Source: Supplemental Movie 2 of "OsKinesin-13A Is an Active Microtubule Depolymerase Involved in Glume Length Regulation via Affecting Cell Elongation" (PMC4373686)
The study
The authors study sar1, a rice mutant with small, round grains. It carries a single-nucleotide deletion in the OsKinesin-13A gene that causes a premature stop within the kinesin motor domain. Animal kinesin-13 proteins are known regulators of microtubule dynamics; the authors ask what this plant member does in cells and in organ growth.

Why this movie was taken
It is one of four time-lapse movies used to follow individual microtubules in living root cells of wild type (Movies 1 and 3) and sar1 (Movies 2 and 4). This one is sar1. The cells express EGFP-tagged rice α-tubulin (green), which labels microtubules. Root tips from one-month-old transgenic plants were imaged by spinning disk confocal microscopy; most cells analysed were at the late elongation or differentiation stage. Single panel. Blue arrowheads mark the position of a selected microtubule; the red arrowhead tracks its plus end. The printed clock (min:s) runs from 00:00 to 02:00 over 184 frames, about 0.65 s apart if evenly spaced. Scale bar 5 µm.

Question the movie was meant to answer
How does the plus end of an individual microtubule behave over time in a sar1 root cell?

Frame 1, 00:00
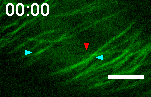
The cell's cortical microtubules lie just beneath the plasma membrane, where in plants they guide cellulose synthase and so help set the direction in which the wall yields and the cell expands. Each is a polymer of α/β-tubulin dimers. From other plant work, its plus end alternates between growth, pause and rapid shortening, while its minus end is less dynamic and often loses subunits slowly. Animal kinesin-13s use ATP to peel tubulin from microtubule ends and promote catastrophe, the switch from growth to shortening. The sar1 truncation within the motor domain probably disables OsKinesin-13A. If the plant protein works similarly, sar1 plus ends might shorten more slowly or less often, which this movie can test for one filament.

At the start, the cell has an assembled, roughly parallel oblique array. EGFP-tubulin is concentrated in long filaments, and the brighter, thicker ones are probably bundles of overlapping microtubules. The haze between them probably includes unpolymerized tubulin. The selected microtubule lies between the blue arrowheads, about 9 µm apart, with its plus end marked near a bright bundle. It is too faint to trace continuously through the sparse region, and one frame cannot show whether its end is growing, paused or shortening.

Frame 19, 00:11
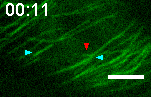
The marked plus end pauses over these 11 seconds. Averaged over several seconds, a faint strand already projects about 1 µm from the bright bundle into the sparse cortex, and its end holds its place to within about 0.1 µm. At the several micrometres per minute typical of growing plant plus ends in other work, a steady run would have added roughly half a micrometre or more, and rapid shortening would have removed more, so tubulin gain and loss are probably nearly balanced. The authors' mark lies slightly nearer the bundle than this visible end, so it is only an approximate guide to the tip. Such a brief pause says little about OsKinesin-13A loss.

The surrounding array keeps its oblique order. The short filament near the far blue arrowhead holds its length, while a shallow-angled filament farther up the same side of the sparse cortex gains about 0.2 µm, so assembly is under way elsewhere in this cell. I would also revise the first note: the blue arrowheads may bracket the microtubule's eventual path rather than its present length.

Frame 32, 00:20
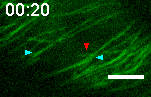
The selected sar1 plus end ends its pause and probably begins to grow. The end of the faint strand holds still until about 00:15, then moves roughly 0.2 µm farther from the bright bundle by 00:20, although the authors' mark has not advanced. The gain is small, but it is in the direction of the far blue arrowhead and amounts to a few micrometres per minute at most, as expected if tubulin addition has just begun to exceed loss. The pause itself, about 15 seconds, could reflect balanced exchange or a tip held by cortical contacts; the tubulin label cannot separate these. Pauses also occur in wild-type plant microtubules, so this one cannot be attributed to loss of OsKinesin-13A.

The wider array keeps its oblique order. The shallow-angled filament beyond the gap gains about 0.3-0.4 µm more. By 00:20 the short filament near the far blue arrowhead seems to meet the strand ahead of it, but the join is too faint to distinguish slight growth from signal fluctuation.

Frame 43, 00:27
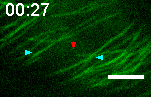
The selected sar1 plus end is growing away from the bright bundle into the sparse cortex, toward the far blue arrowhead. The faint strand lengthens by about 0.25 µm over these seven seconds, close to 2 µm/min, which is modest net tubulin addition for a plant cell. The authors' mark is absent around 00:21-00:23, then reappears about 1.8 µm farther that way and stays there through 00:27. Its jump would imply about 40 µm/min, so it reflects stepwise annotation; the mark now lies about half a micrometre ahead of the visible end, and its stillness since 00:23 does not mean a pause.

Inside the bright bundle the opposite happens. From about 00:21 an end retreats along it toward the point where the selected strand crosses, roughly 1 µm by 00:27, leaving thinner, dimmer polymer behind. At about 12 µm/min this is probably one member of the bundle in rapid shortening, so rapid depolymerization still occurs in this sar1 cell.

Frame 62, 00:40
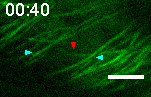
The selected sar1 plus end keeps growing slowly and steadily across the sparse cortex. The strand from the bright bundle lengthens by about 0.45 µm in these 13 seconds, again close to 2 µm/min, so tubulin addition continues to exceed loss. The authors' mark stays where it was placed around 00:23, but the strand's end moves toward it and by 00:40 lies just beneath it, with nothing traceable beyond. The still mark therefore does not show a pause; the tip has caught up with it. No catastrophe of this filament is seen.

Within the bright bundle, the end that began to retreat near 00:21 continues back to the strand's crossing point by about 00:34, some 3 µm in 13 seconds. The bundle stays thinner and dimmer there afterward, so it has probably lost one microtubule by rapid shortening. A lower filament near the far blue arrowhead begins to lengthen toward the gap, also at about 2 µm/min. The array keeps its oblique order.

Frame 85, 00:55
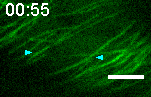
The selected sar1 plus end continues its steady growth, gaining about 0.5 µm in these 15 seconds, still close to 2 µm/min. The authors' mark holds its place until it disappears at 00:55, while the end of the strand passes beneath it and by 00:55 lies about 0.4-0.5 µm beyond it, toward the far blue arrowhead. The persisting, lengthening strand shows that the mark's disappearance is not loss of the filament. The even advance suggests that tubulin addition exceeds loss throughout, with no pause or catastrophe resolved. That would fit reduced depolymerizing activity without OsKinesin-13A, yet one filament over 55 seconds cannot show it.

In the neighbouring array, two filaments beside the far arrowhead also extend toward the gap, each by about 0.4 µm. Their added length accumulates gradually, so it is assembly rather than a change of focus. They grow at about the same rate as the selected end but in the opposite direction, so this part of the array has mixed polarity if these are also plus ends. The oblique order persists.

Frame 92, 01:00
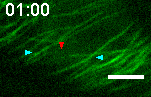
The selected sar1 plus end grows a little farther across the sparse cortex, by about 0.15-0.2 µm in five seconds, at the same rate of about 2 µm/min as before. From 00:56 the authors' mark reappears about midway between the blue arrowheads, roughly 1.7 µm nearer the far one, and stays there through 01:00. The strand from the bright bundle still points that way and ends about 1 µm short of the mark.

A real jump within one or two seconds would be implausibly fast. The strand's own end advances smoothly through the mark's step, so the mark again lies ahead of the visible tip and the stepping comes from annotation. Tubulin addition has probably exceeded loss without interruption since growth began.

No catastrophe of this filament is evident after a minute. That is compatible with reduced depolymerizing activity in sar1, but a growing wild-type filament could look the same. The surrounding array keeps its oblique order.

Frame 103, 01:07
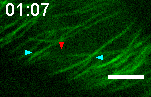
The selected sar1 plus end keeps growing, by about 0.25 µm in these seven seconds, or roughly 2 µm/min. The authors' mark keeps the place it took around 00:56, so the growth shows only in the strand, which lengthens from the bright bundle and still ends about 0.8 µm short of the mark. The direction is clear: the strand's base stays at the bundle and its far end gains polymer.

The lower filament beside the far arrowhead also reaches toward the gap, but it lies along a separate, steeper line and is itself lengthening by about 0.2 µm. It is therefore a neighbour adding tubulin, not the selected microtubule shrinking.

On the bundle's other side, brighter polymer that overlay the strand's continuation fades between about 01:00 and 01:05, leaving a thin line roughly in line with the strand. The selected microtubule therefore probably crosses the bundle. The lost label could be shortening of an overlapping neighbour or its sideways movement.

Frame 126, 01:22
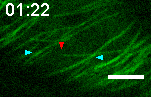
The selected sar1 plus end goes on growing at about 2 µm/min, gaining roughly 0.45 µm in these 15 seconds. The authors' mark has not moved since about 00:56, but the strand from the bright bundle gains length gradually and by 01:22 ends only 0.3-0.4 µm short of the mark. Tubulin addition therefore still exceeds loss; the stationary mark conceals the growth. The strand is about equally bright along its length, which fits a single microtubule lengthening at its end rather than existing polymer becoming clearer.

The lower filament by the opposite arrowhead extends by a similar amount toward the gap, and a filament just beyond it also lengthens up and across the upper edge of the sparse cortex. Such similar slow rates at several ends suggest a cell-wide influence, perhaps the tubulin supply or shared end-binding proteins, though nothing here reports those.

No catastrophe of the selected filament is resolved. That is compatible with lost depolymerizing activity, but also with ordinary wild-type growth. The neighbouring array keeps its oblique order.

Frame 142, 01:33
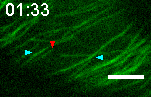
The selected sar1 plus end gains about 0.4 µm more in these 11 seconds, advancing across the sparse cortex toward the far blue arrowhead at a little over 2 µm/min. The authors' mark stays put until about 01:32, by when the strand's end has reached it, and then steps about 1.2 µm nearer that arrowhead. Spread over the 37 seconds since its previous step, the mark averages 2 µm/min, in agreement with the strand itself. A pause followed by faster growth is unlikely, because the strand lengthens evenly.

After the step the strand again ends about 1 µm short of the mark, so the mark is set ahead of the visible tip. The lower filament by the far arrowhead now reaches close to the mark, having extended slowly toward the gap. Its continued lengthening excludes slow shortening of that end.

After 93 seconds no catastrophe of the selected filament is resolved. That fits weaker depolymerizing activity in sar1, but without a wild-type comparison it does not demonstrate it. The array keeps its oblique order.

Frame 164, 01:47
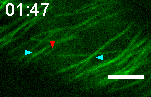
The selected sar1 plus end shows no catastrophe and keeps adding tubulin at about 2 µm/min. The authors' mark holds its place throughout these 14 seconds, but the strand from the bright bundle lengthens gradually by about 0.45 µm, so that its end, about 1.1 µm short of the mark at 01:33, lies about 0.7 µm short by 01:47. The advance continues the same line and rate as before, so it is growth rather than existing polymer becoming clearer. A faint line beyond the bundle again lies roughly in line with the strand, supporting a microtubule that crosses the bundle.

Across the gap, a neighbour running along the upper edge of the sparse cortex also extends its free end by about 0.4 µm, so slow assembly continues at more than one end in this cell. The bundle's own tapering end is traceable over a variable length, reaching less far by 01:47. Such short-lived changes without a steady retreat do not show tubulin loss and probably reflect focus or signal. The array otherwise keeps its oblique order.

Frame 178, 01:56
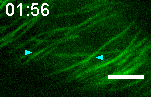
The selected sar1 plus end is still adding tubulin, with no catastrophe resolved. The strand from the bright bundle lengthens gradually toward the authors' mark, by about 0.4 µm in nine seconds, leaving it about 0.3 µm short. That is roughly 2.5 µm/min, at most slightly faster than before. The mark stays in place through 01:55 and is gone by 01:56, while the strand persists. Its absence therefore does not indicate depolymerization; earlier disappearances also came with an advance of the mark.

The tapering end of the bright bundle is traceable over a variable length from 01:48 to 01:56 without steady retreat. Changes that brief are too fast for polymerization and probably reflect focus or signal. The lower filament beside the far arrowhead, which has been extending toward the gap, now looks continuous past the former mark and meets the neighbours above it. It runs along its own steeper line, so it is a separate microtubule or bundle rather than the tracked one.

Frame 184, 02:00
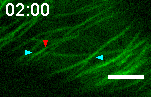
The selected sar1 plus end is still growing as the movie ends, about halfway across the sparse cortex, with no catastrophe resolved. The strand gains only about 0.15 µm in these four seconds, in line with its earlier rate. The authors' mark returns by 01:57 about 1 µm nearer the far blue arrowhead and stays there through 02:00. Spread over the 24 seconds since its last step, that is about 2.4 µm/min, so growth has not clearly quickened. The strand again ends about 1 µm short of the mark.

The last half-micrometre or so of the strand is deflected slightly, by about 0.1 µm, toward the oblique neighbours, but a dark gap of nearly 1 µm still separates the tip from the nearest of them. The tip has therefore not reached that filament, and bundling, crossing or collision catastrophe is not tested here.

Altogether the mark moved about 5.7 µm, or 2.8 µm/min, while the visible strand lengthened about 3.7 µm, or 2.1 µm/min after an initial pause. Such persistent growth fits lost depolymerizing activity, but only catastrophe and shortening rates from many filaments, compared with wild type, could show it.

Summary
Cortical microtubules form the oblique array that helps guide wall synthesis in this sar1 root cell. Growth of a plus end requires tubulin addition to exceed loss; animal kinesin-13s oppose this by removing tubulin from ends, and Arabidopsis kinesin-13A also depolymerizes microtubules [PMC4169273]. The tracked filament projects about 1 µm from a bright bundle, pauses for about 15 seconds, then lengthens steadily into the sparse cortex to the end, by about 3.7 µm at close to 2 µm/min. The faint strand can be seen longer at 00:27, 01:00, 01:33 and 02:00. The authors' mark moves the same way in four steps, 5.7 µm in all, near 2.8 µm/min; its still phases after 00:23 conceal growth rather than show pauses. Several neighbours on the far side of the gap also extend at about 2 µm/min. One end inside the bright bundle instead retreats about 3 µm between 00:21 and 00:34, at 12-13 µm/min, so rapid shortening does occur in this cell. The wider array keeps its oblique order.

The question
The movie answers for one filament: the selected sar1 plus end pauses briefly, then grows at about 2 µm/min, with no resolved catastrophe or sustained shortening. The clearest evidence is the lengthening strand at 00:27, 01:00, 01:33 and 02:00; at 00:00 a single frame cannot show it. In the last three of these the strand ends about 1 µm short of the mark, because the mark is set ahead of the visible tip. It does not show what OsKinesin-13A does. A wild-type end in Movie 1 also grows for a minute, at about 5 µm/min. By the authors' marks, the wild-type end in Movie 3 and the sar1 end in Movie 4 both later retreat. The selected end is slow beside the roughly 7 µm/min measured in Arabidopsis cotyledon cells [PMC5443160], and slow growth is not a direct prediction of losing a depolymerase. Showing an effect requires catastrophe frequency and shortening rate from many filaments in both genotypes.

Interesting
1. The tracked microtubule probably crosses the bright bundle, at roughly 30-40°, since a line on the other side is roughly in line with it at 01:00 and 02:00. Shallow encounters often lead to bundling in plant cells, and new branches form at about 40° on average [PMC4389349], so crossing could reflect altered encounter behaviour, or the filament could be a branch with an unrelated line beyond. Confidence: moderate for crossing, low for any sar1 effect. Test: score encounter outcomes by angle in both genotypes, with a γ-tubulin marker for branching.

2. The strand's last part bends very slightly toward the oblique neighbours at 02:00, though its tip is still nearly 1 µm from them. It may be beginning to align with the array. Confidence: low. Test: image longer with an EB1 marker and see whether tips bundle, cross or undergo catastrophe.

3. The bright bundle is thinner and dimmer on its tapering side at 01:33 and 02:00 than at 00:00. The change travels along it as a retreating end between 00:21 and 00:34 and then persists, so one member probably shortened rapidly, implying that sar1 retains other turnover routes. Confidence: moderate for shortening, low for which end or whether severing began it. Test: two-colour imaging of tubulin and EB1, with a katanin marker to detect severing.

